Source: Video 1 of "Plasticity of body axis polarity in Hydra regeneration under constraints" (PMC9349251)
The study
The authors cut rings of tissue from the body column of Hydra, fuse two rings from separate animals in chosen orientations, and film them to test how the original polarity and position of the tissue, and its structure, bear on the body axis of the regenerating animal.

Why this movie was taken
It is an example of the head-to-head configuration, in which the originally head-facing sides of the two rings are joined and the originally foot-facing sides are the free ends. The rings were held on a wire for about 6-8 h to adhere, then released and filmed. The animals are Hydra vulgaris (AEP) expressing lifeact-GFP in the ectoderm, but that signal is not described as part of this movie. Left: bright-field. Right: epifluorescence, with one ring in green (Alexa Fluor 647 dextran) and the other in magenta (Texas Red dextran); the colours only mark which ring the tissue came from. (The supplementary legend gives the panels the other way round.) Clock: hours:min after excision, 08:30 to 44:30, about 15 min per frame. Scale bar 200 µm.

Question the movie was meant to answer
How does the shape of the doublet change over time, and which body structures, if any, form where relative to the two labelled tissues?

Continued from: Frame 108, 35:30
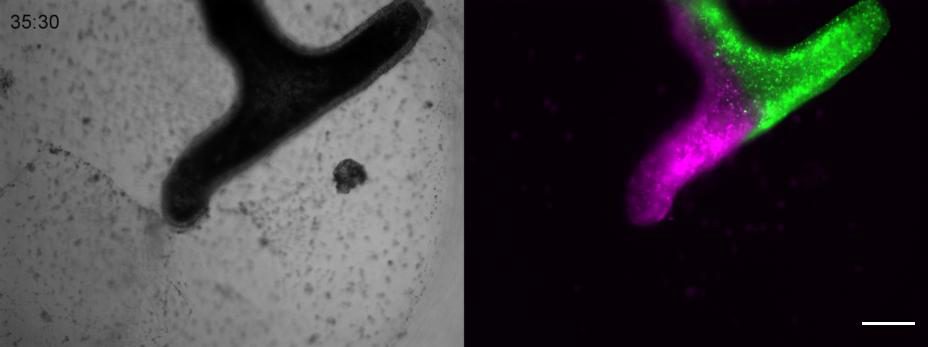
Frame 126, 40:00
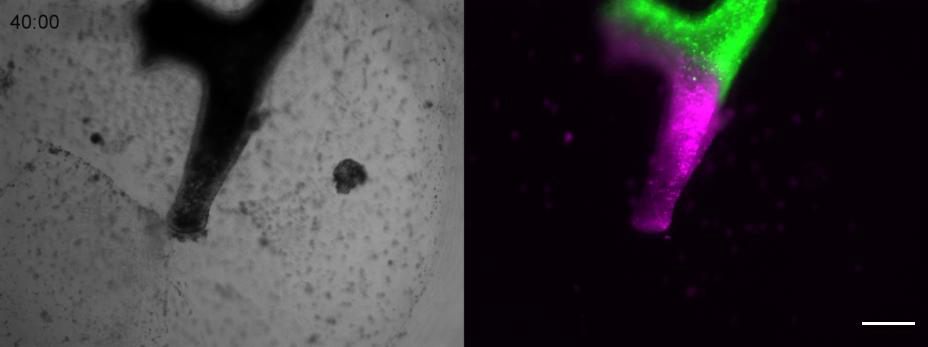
The head-to-head junction has now probably formed a head. From 35:45 a short peg and a blurred strand over 200 µm long leave opposite corners of the arm's broad end, matching the processes at 34:30 to 35:15, and they show again at 36:15 and 37:45. The peg is about 100 to 150 µm long until 36:15 and about 200 µm at 38:15. Their recurrence and shape fit tentacles, strengthening my earlier reading. Alexa 647 tissue enters the peg; the strand leaves the Texas Red-side corner. By 40:00 that end has blurred and partly left view, so loss cannot be inferred. No mouth is visible. A small clump with Texas Red beside the body by 36:15 could be expelled waste or drifting debris.

The Texas Red tip holds within about 50 µm for 4.5 hours, flattened and ringed by granules, as a basal disc secreting sticky material would be. The rest of the body pivots on it, while the knobbed Alexa 647 end swings freely. At 39:15 the body moved between exposures, so the apparent gap between the rings is not separation.

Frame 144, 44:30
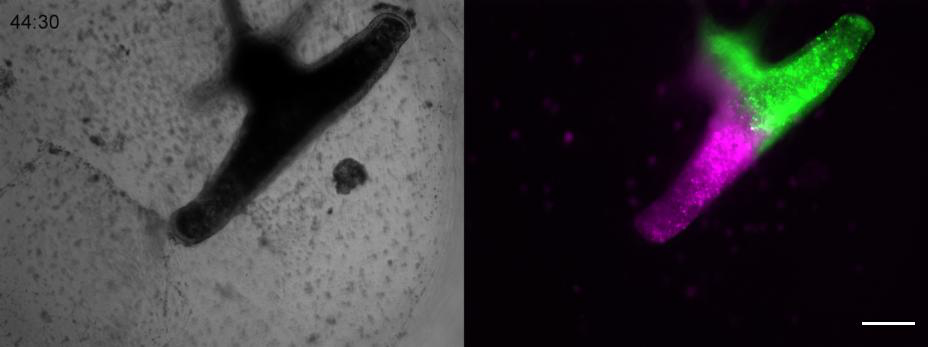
The doublet has settled the polarity conflict with a tentacle-bearing head at the head-to-head junction and a foot-like disc at each foot-facing end. At 42:30 the raised junction arm swings into focus and at least four processes radiate from its end. One runs more than 300 µm out of view, one is about 200 µm long, another is beaded and leaves view, and a short one is about 100 µm. They are slender, beaded and arranged around a blunt apex, as tentacles with batteries of stinging cells would be. A long one ending in a small knob also shows at 41:15, and three blurred ones at 44:30. Alexa 647 tissue dominates the arm and enters several, while the short process on the other flank is Texas Red tissue and recurs at 41:30 and 42:15, so both rings supply the head. The mouth itself is still not visible.

The Texas Red tip stays within about 100 µm while muscles swing the body to and fro around it. At 43:00 and 44:30 the Alexa 647 end also comes into focus as a rimmed knob with clumps against it, but it moves between those times, so only the Texas Red end is clearly gripping.

The boundary holds to the end, apart from a few two-dye specks. Both rings probably kept their original polarity, with an unseen Wnt organizer likely at their joined edges.

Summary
Two Hydra rings, joined by their head-facing edges, acted as one muscular tube that turned a polarity conflict into a three-armed body. At 08:30 it was a smooth cylinder about 0.75 mm long. Ectodermal longitudinal and endodermal circular muscles probably drove its repeated stretching, recoil and rolling, often within 15 minutes. The cavity filled and emptied: material left beside the Texas Red end by 08:45 and the Alexa 647 end by 11:30. The body then inflated from about 14:15 and burst at the Texas Red end by 19:15, refilled and collapsed by 27:30 with debris beyond the junction arm, and deflated once more by 31:30. A shoulder at the junction, traceable to about 14:15, became a cone by 20:45, projected roughly 200 µm by 22:15 and formed an arm of about 400 µm by 34:45. Thin processes, very probably tentacles, appeared on it from 34:30, with at least four at 42:30. The Texas Red end held one spot by 28:00 and the Alexa 647 end by 31:00, in alternation, as basal discs would. The ring boundary stayed sharp apart from a few two-dye specks. Both rings probably kept their polarity, with a Wnt organizer, not imaged here, at the joined edges.

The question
The doublet changed from a cylinder (08:30) to a tapered tube with a junction cone (20:45 to 22:15), then to a body with a side arm and two foot-like ends (31:00 to 44:30). A head with tentacles formed at the junction from both rings: Alexa 647 tissue dominates it, but at least one short tentacle is Texas Red tissue. Foot-like discs formed at both originally foot-facing ends, one from each ring. The movie answers clearly for shape and for where the new axis arose. Identity is well supported for the head by the beaded tentacles at 42:30, though no mouth is seen. The feet are inferred from grip and form, most securely at the Texas Red end.

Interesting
1. The whole joined edge was head-facing, yet the arm grew from one flank, where a shoulder was already present at 14:15. One site may have won early and inhibited the rest, or a graft mismatch may have biased it. Confidence is moderate. Image a Wnt3 reporter and ectodermal actin around the junction, and offset the rings deliberately.

2. The apparent venting site changed. Debris appeared at the free ends at 08:45, 11:30 and 19:15, but beyond the junction arm at 27:30, and after 31:30 the body did not visibly inflate again. Cut ends may have been weak first, with a mouth later relieving pressure; in regenerating spheroids ruptures form at foci of actin fibres, mostly at the future head (PMC11925399), and a working mouth releases fluid earlier (PMC8664257). Whether stretch also helped the cone, which sharpened about 90 minutes after the 19:15 burst, is open. Confidence is moderate for the shift and low for stretch. Load the cavity with dye to see each leak, and change the medium's osmolarity while imaging Wnt3.

3. The ends gripped by 28:00 and 31:00, before tentacle-like processes appeared at 34:30, and exchanged grip repeatedly. Foot function may mature before the head, in line with spheroids in which the foot seems to be specified sooner (PMC8664257), and the two feet might be coordinated through one nerve net. Confidence is moderate for the order and low for coordination. Stain for basal-disc peroxidase over time, and combine neuronal calcium imaging with nerve-cell depletion.

